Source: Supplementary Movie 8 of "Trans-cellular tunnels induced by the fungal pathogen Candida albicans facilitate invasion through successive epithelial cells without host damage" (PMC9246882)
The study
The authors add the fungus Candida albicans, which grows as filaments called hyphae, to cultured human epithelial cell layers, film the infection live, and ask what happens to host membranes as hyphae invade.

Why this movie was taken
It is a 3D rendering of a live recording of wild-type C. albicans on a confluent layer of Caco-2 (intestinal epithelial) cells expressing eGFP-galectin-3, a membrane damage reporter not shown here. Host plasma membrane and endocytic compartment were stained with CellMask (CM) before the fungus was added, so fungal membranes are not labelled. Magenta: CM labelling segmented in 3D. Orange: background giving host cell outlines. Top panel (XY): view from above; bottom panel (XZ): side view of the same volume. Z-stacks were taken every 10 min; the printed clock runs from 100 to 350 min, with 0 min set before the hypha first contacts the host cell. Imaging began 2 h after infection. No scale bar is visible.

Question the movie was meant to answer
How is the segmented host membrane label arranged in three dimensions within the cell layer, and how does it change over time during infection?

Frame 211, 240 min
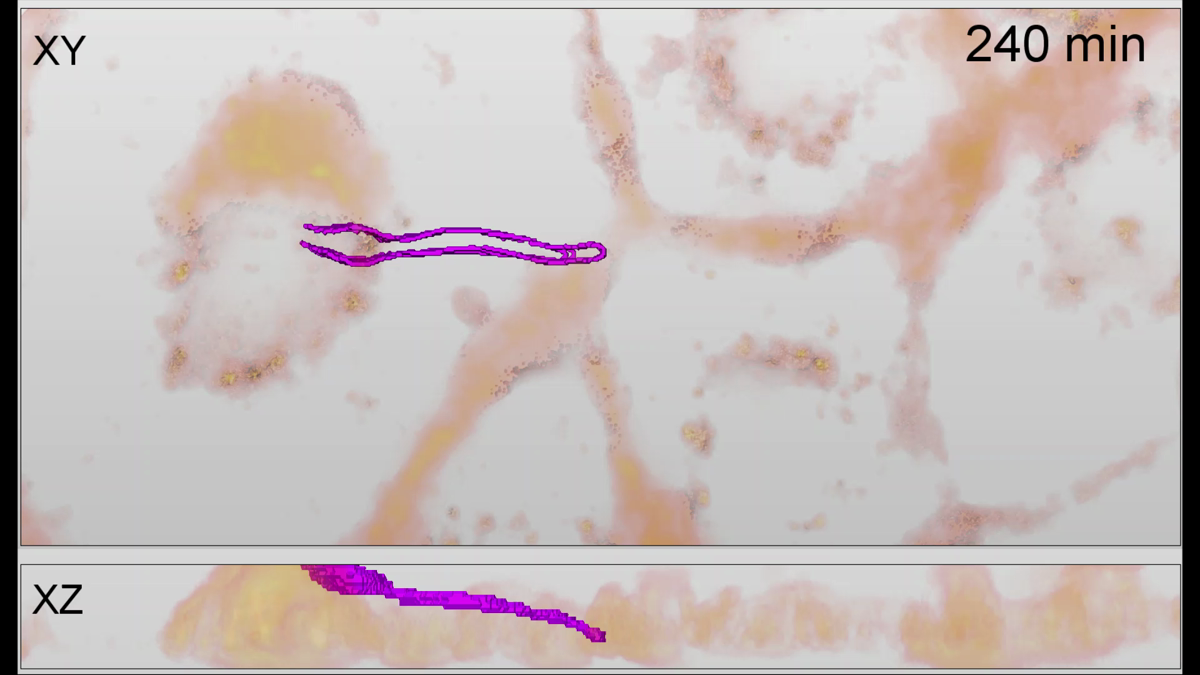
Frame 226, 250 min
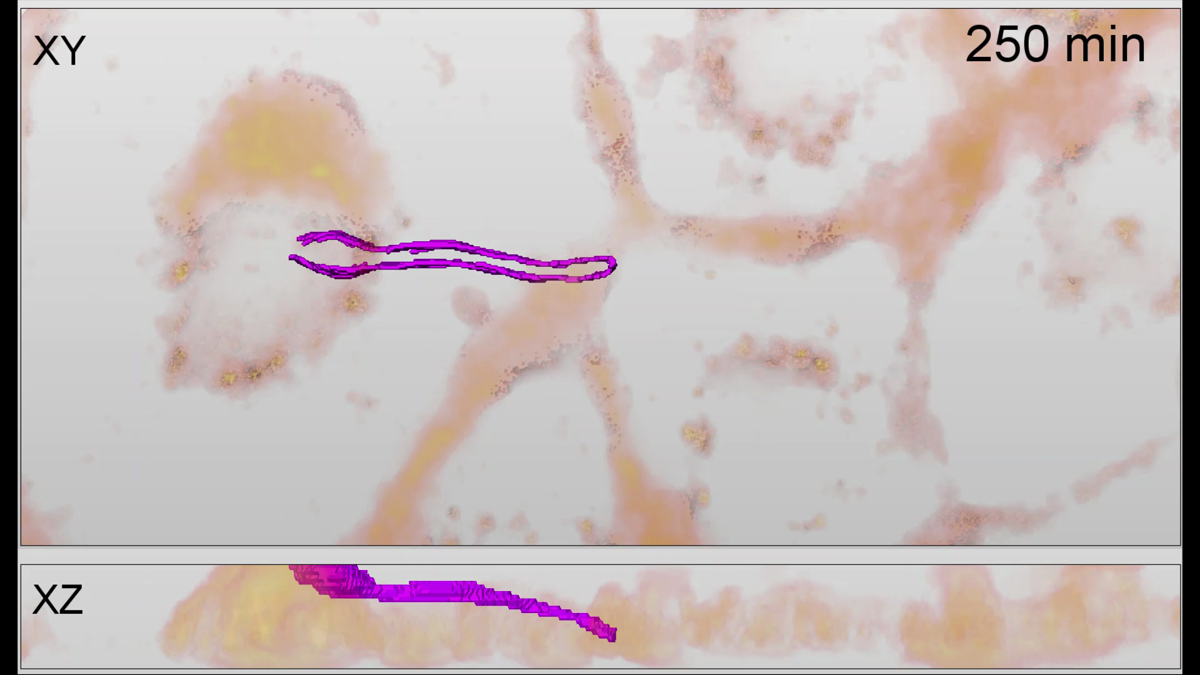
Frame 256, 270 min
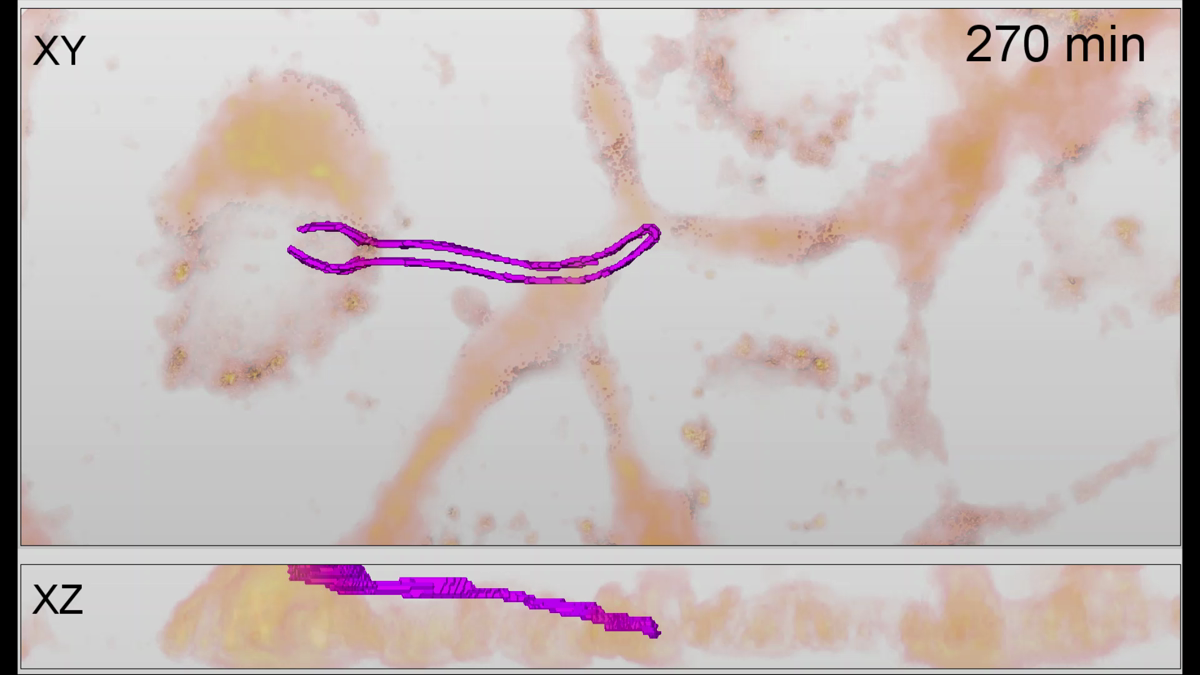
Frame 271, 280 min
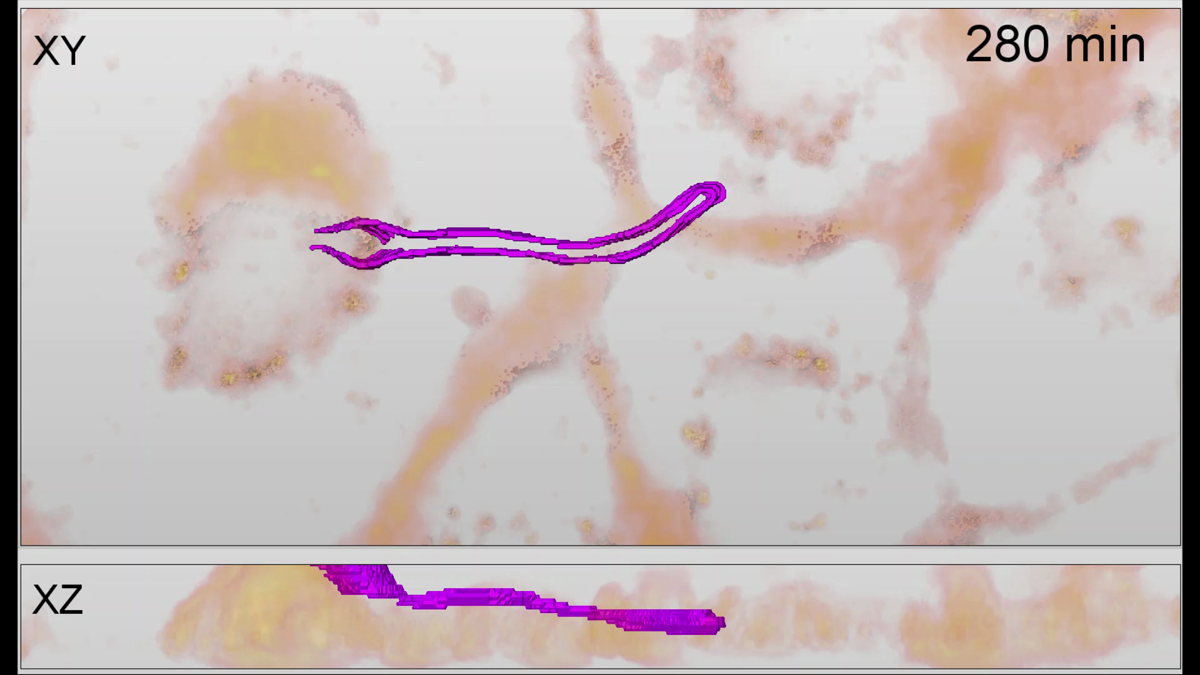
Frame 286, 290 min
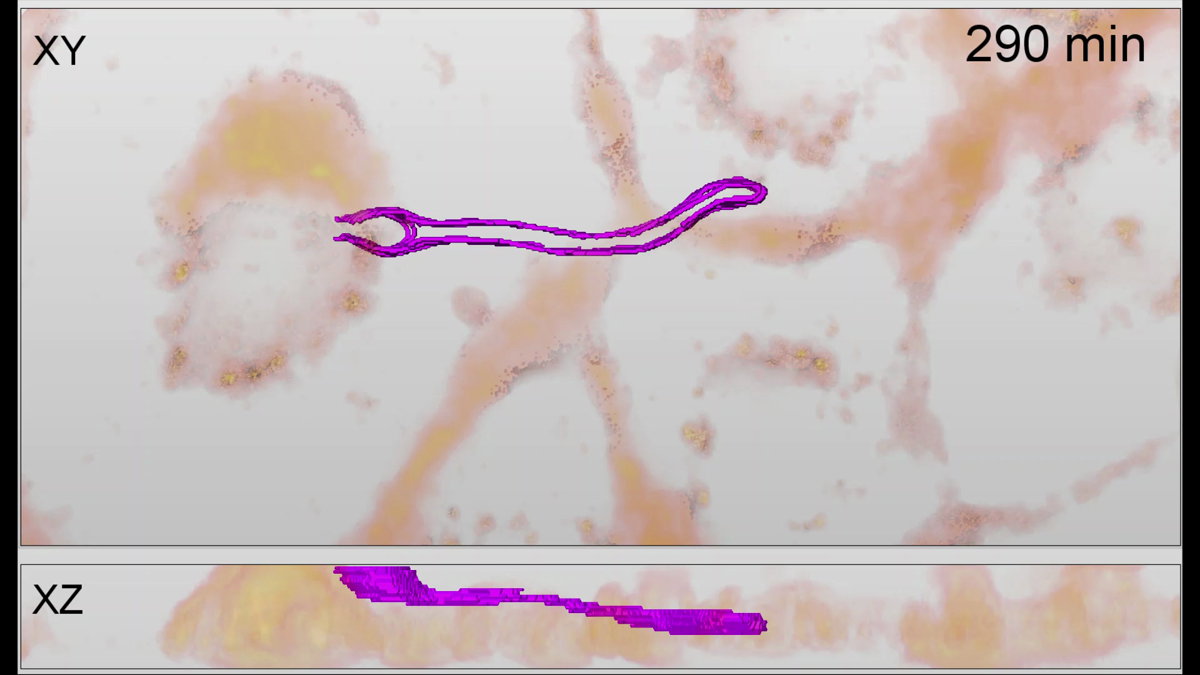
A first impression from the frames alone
Arching and backward sliding followed by a surge suggest stored elastic load released at a cell border. From 240 to 270 min the tip is deflected while the outer sleeve slides back and the middle rises. At 280 min the tip jumps about three sleeve widths and the arch lowers. The companion recording described in the notes has the cells moving the opposite way, so drift does not explain the jump. Filament buckling in stiff material is known; an apparent load-and-release cycle at a living epithelial border would make the sleeve shape a possible gauge of the border's resistance. Buckling is inferred because the hypha is unlabelled here.

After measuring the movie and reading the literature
Fungal filament stalls at cell border, then jumps
In one of two filmed crossings between living gut cells, a Candida filament kept growing while its tip fell behind at the cell border for about 50 minutes, then the filament slid forward and its tip jumped about three times further than growth allowed, while the bulged border sprang back locally.

A Candida hypha that has tunnelled through one intestinal cell must deform the border with the next. In one of the two crossings that could be followed, the tip fell behind at the border and then jumped. The other, Movie 9, shows no stall or surge, so nothing here is claimed for Caco-2 crossings in general. No force was measured, and the decisive tests (faster imaging, a labelled hypha, softened junctions) cannot be run on these files.

The rendering has a frozen background, so its positions include drift. Movie 7, the same event in phase, Gal-3 and CellMask, allowed correction against each host nucleus. Growth was estimated by sliding the sleeve's bending profile between times. From 220 to 270 min growth was about 3-4.5 um per 10 min while the tip fell 6.3 um behind. In the next interval growth was 2.75 um and the tip moved 9.2-9.9 um, an excess of 6.8 um; the other 14 intervals gave -0.2 ± 1.2. Raw phase shows the shaft sliding forward 3.9-5.0 um in that interval, and the tented border beside the hypha recoiled. Correction enlarges the jump, and raw images exclude a segmentation slip.

Several measurements weaken the mechanical reading. Net backward slide in phase is 2.6-3.6 um, about half the deficit, with slight forward motion at 240-260. Half the deficit falls in one interval where the growth estimate is highest. Border segments away from the hypha hardly move. The nuclei part by 1.2 um and return 1.05 um, but a similar step occurs at 370-380 min. The same hypha shows no comparable stall near the next border by 350 min.

The first reader's mechanism is only partly right. The arch inside the cell stores about 1 um and does not unload at release; much of the 240-250 backward slide is drift. A border that held and then yielded is the best explanation (0.68), but release at the entry, where phase shows a changing ring, or a host contraction as trigger, remains possible. No focal Gal-3 appeared at the tip.

The source figure of this event skips 260-280 min, and the passages searched do not mention a stall or jump. Buckling, backward push and a forward jump on release are already reported for this fungus in elastomer (PMC7488538). What is left as new is one example at a living cell border, with local host recoil.

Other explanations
1. Stage drift/frozen background. Predicts that correction removes the jump; it enlarges it (8.1 raw to 9.2-9.9 um). It does explain most of the 240-250 left-edge slide. 0.03 for the jump.
2. Growth burst. Predicts a stationary shaft; phase shows the shaft moving 3.9-5.0 um. But that is less than the 6.8 um excess, so a partial contribution or growth-estimate error of 2-3 um is not excluded. Pure burst 0.03.
3. Host movement carries the hypha. Nuclei shift only about 1 um relative to each other, far below the excess; contraction could still trigger release. 0.14.
4. Release of a tether at the entry, or movement of the external hypha and germ cell. The entry changes shape at 280 and the outside hypha is out of focus. Border recoil favours the border but could follow passively. 0.17.
5. Segmentation error. Excluded by phase and CM images of the tip at 270 and 280. 0.02.
6. Membrane rupture as the thing that yields. No focal Gal-3 spot at the tip at 270-310; the level rises diffusely as the tip enters brighter cell 2. Damage not seen by Gal-3 is not excluded.

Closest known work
PMC7488538 (opened by passages) is nearest: C. albicans filaments in PDMS buckle, push the mother cell back, and on leaving the elastomer "the tip of the filament appears to jump forward"; Fig. 3a is "Filament buckling and release". Same: organism, resistance, backward push, forward jump. Different: inert elastomer at about 100 kPa, exit into an open well. What is left as new: the same sequence at one living cell-cell border, with local host recoil and the tip passing into a second cell. That paper already suggests relevance to epithelial penetration.
PMC9246882 (source, opened by passages): same event, no stall or jump described.
Abstracts only, not opened: PMC4371639 (tip reorientation on contact), PMC4775037 (tight junctions limit Caco-2 invasion), PMC8755444 (membrane repair under hyphal force), PMC10581180 (hyphal folding in phagosomes).

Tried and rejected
Whole-region registration replaced by separate nuclear tracks because regions move differently. Arc minus chord of the intracellular sleeve as load gauge: fails, 1.09 at 270, 1.35 at 280, 1.19-1.51 later. Far border segments as recoil measure: little change. Movie 9 tip steps 4.8, 4.6, 4.1, 3.0, 2.7, 2.3 um per 10 min: slowing but no stall or surge at the border, not drift-corrected; from -10 min the threshold failed and was discarded; the far wall crossing leaves the frame. HeLa Movies 3 and 6 by eye only. Nuclear separation before 200 min is too noisy (SD up to 6 px). The next border of this same hypha (cell 2, 320-350 min): tip 2.6-4.4 against growth 2.0-4.0, no comparable stall before the movie ends.

